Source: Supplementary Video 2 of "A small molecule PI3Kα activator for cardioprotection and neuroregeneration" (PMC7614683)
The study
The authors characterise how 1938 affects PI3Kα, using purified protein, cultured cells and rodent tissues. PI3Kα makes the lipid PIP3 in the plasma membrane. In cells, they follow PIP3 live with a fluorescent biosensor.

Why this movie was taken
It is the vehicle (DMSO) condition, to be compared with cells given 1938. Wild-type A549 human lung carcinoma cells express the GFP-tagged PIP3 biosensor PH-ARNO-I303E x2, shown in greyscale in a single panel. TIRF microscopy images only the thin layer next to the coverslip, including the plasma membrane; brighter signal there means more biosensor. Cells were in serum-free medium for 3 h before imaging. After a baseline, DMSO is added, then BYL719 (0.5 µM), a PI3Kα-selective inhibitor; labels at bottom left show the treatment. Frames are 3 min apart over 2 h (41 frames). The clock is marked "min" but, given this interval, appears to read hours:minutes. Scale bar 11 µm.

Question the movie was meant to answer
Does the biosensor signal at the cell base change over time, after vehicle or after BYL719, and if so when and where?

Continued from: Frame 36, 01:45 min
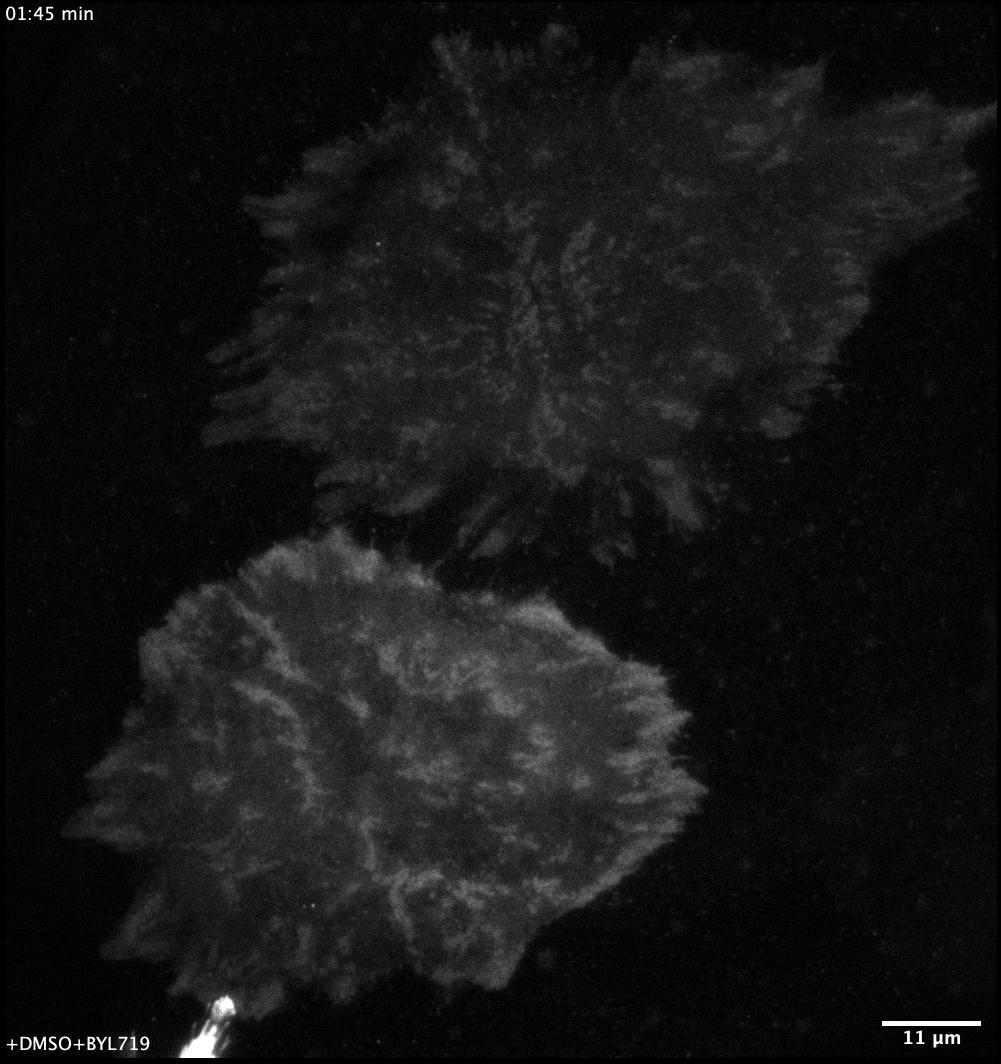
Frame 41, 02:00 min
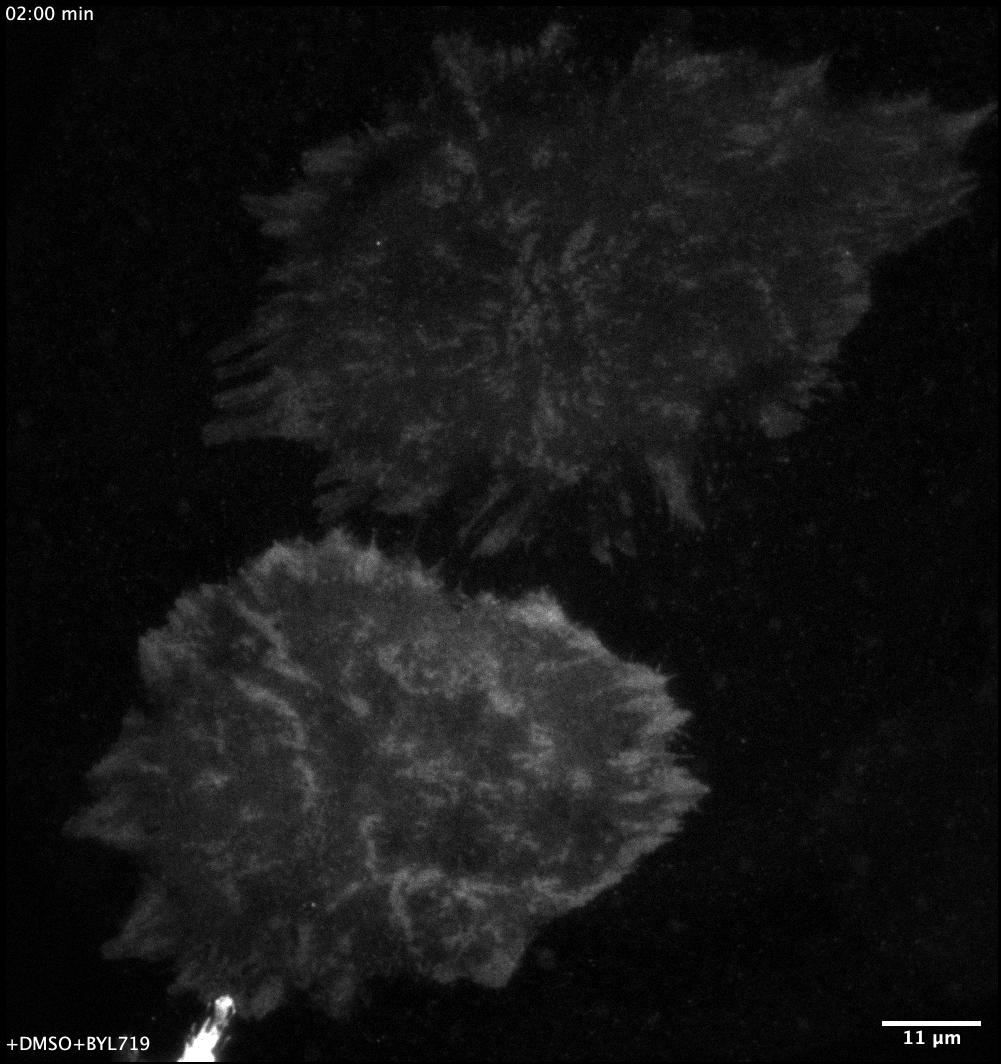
Both cells finish about 30 minutes in BYL719 with the same biosensor pattern at the base but a slightly lower level. The lower cell's fall levels off after about 01:45, near 6% below its level before the inhibitor; the noisier upper cell ends about 8% below. A quick drop followed by a near-plateau fits the removal of a small PI3Kα-made PIP3 pool better than steady bleaching does, though it does not prove it. The lower cell's streaks, patches and margin remain, and the upper cell's radial pattern stays recognisable though faint, so most of the signal does not need PI3Kα activity. These serum-starved cells probably had little PI3Kα-made PIP3 to lose; PIP3 from other isoforms remains possible.

The upper cell's right-hand facing projection narrows to a taper, and the lower cell's edge spikes keep changing, so the cells probably continue remodelling adhesion and actin without a matching local change in signal. Across the movie, vehicle leaves the basal balance unchanged apart from slow drift, and BYL719 is followed by a small loss. That makes the vehicle stretch a flat reference for 1938, with a low but probably not empty PI3Kα-made pool beneath it.

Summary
PI3Kα makes PIP3 from PIP2 in the plasma membrane and phosphatases such as PTEN remove it. The PIP3 biosensor should therefore gather at the base when synthesis outpaces removal. Two serum-starved A549 cells keep this balance close to its starting point for 90 min (clock read as hours:minutes). Through baseline (00:00–00:27) and vehicle (about 00:30–01:27), neither cell gains signal; both drift down slowly, by about 5% in the lower cell and 10% in the upper, and are nearly flat from 01:00. When BYL719 is added (about 01:30), the lower cell drops about 4% within one frame and the upper cell falls similarly, near its noise. By the last 15 min the losses are about 6% and 8%, so a small standing PI3Kα-made PIP3 pool is likely.

The cells also remodel. The upper cell's facing edge separates into tapered projections and loses about a quarter of its contact area, while its far upper-right notch fills in, mainly between 00:15 and 01:15. The lower cell advances a small lobe toward its neighbour at about 01:05–01:25. Its streaks persist throughout, probably reflecting membrane topography.

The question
Vehicle causes no step and no sustained rise in the cell body or margins. BYL719 is followed by a small, lasting fall from its first frame (01:30), clearest at first between the lower cell's streaks. Over an equal time before the inhibitor, the drift was only about 1–2% (lower) and 3–4% (upper). Changes at the upper cell's facing edge and upper-right corner are local and start before BYL719.

The movie answers clearly for large changes and only tentatively for this small one: it has two cells, 3-min sampling, slow dimming and no membrane reference, and an effect of the addition itself is not excluded. The companion movies help. With 1938, wild-type cells gain about 60% within one frame and BYL719 drops them below their starting level within one frame, so sensor and inhibitor can both act that fast. The PIK3CA-knockout cells are too dim to show whether a 4% step is absent.

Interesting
1. The upper cell loses contact area beside its neighbour while its far corner fills in, and the lower cell advances into part of the gap. The upper cell may be slowly repolarising away, as in contact inhibition of locomotion. The shape change is fairly certain, the cause is not. Track isolated and paired cells with an actin marker and DMSO or BYL719.

2. The lower cell's streaks and the upper cell's central radial pattern stay recognisable for 2 h, and the streaks drop less than the membrane between them when BYL719 arrives. They could mark close membrane–glass contact, folds or adhesion-linked structures rather than PIP3. Persistence is certain, identity is not. Co-image a membrane marker and paxillin, with a PIP3-binding-dead sensor and interference reflection.

3. Both cells' left margins become more fringed, with lobes separating into finger-like points. Edges between adhesions may be retracting or lifting as serum starvation continues. I am moderately confident of the change and unsure of its cause. Compare serum-fed cells using paxillin and interference reflection, with myosin inhibition to test contractility.

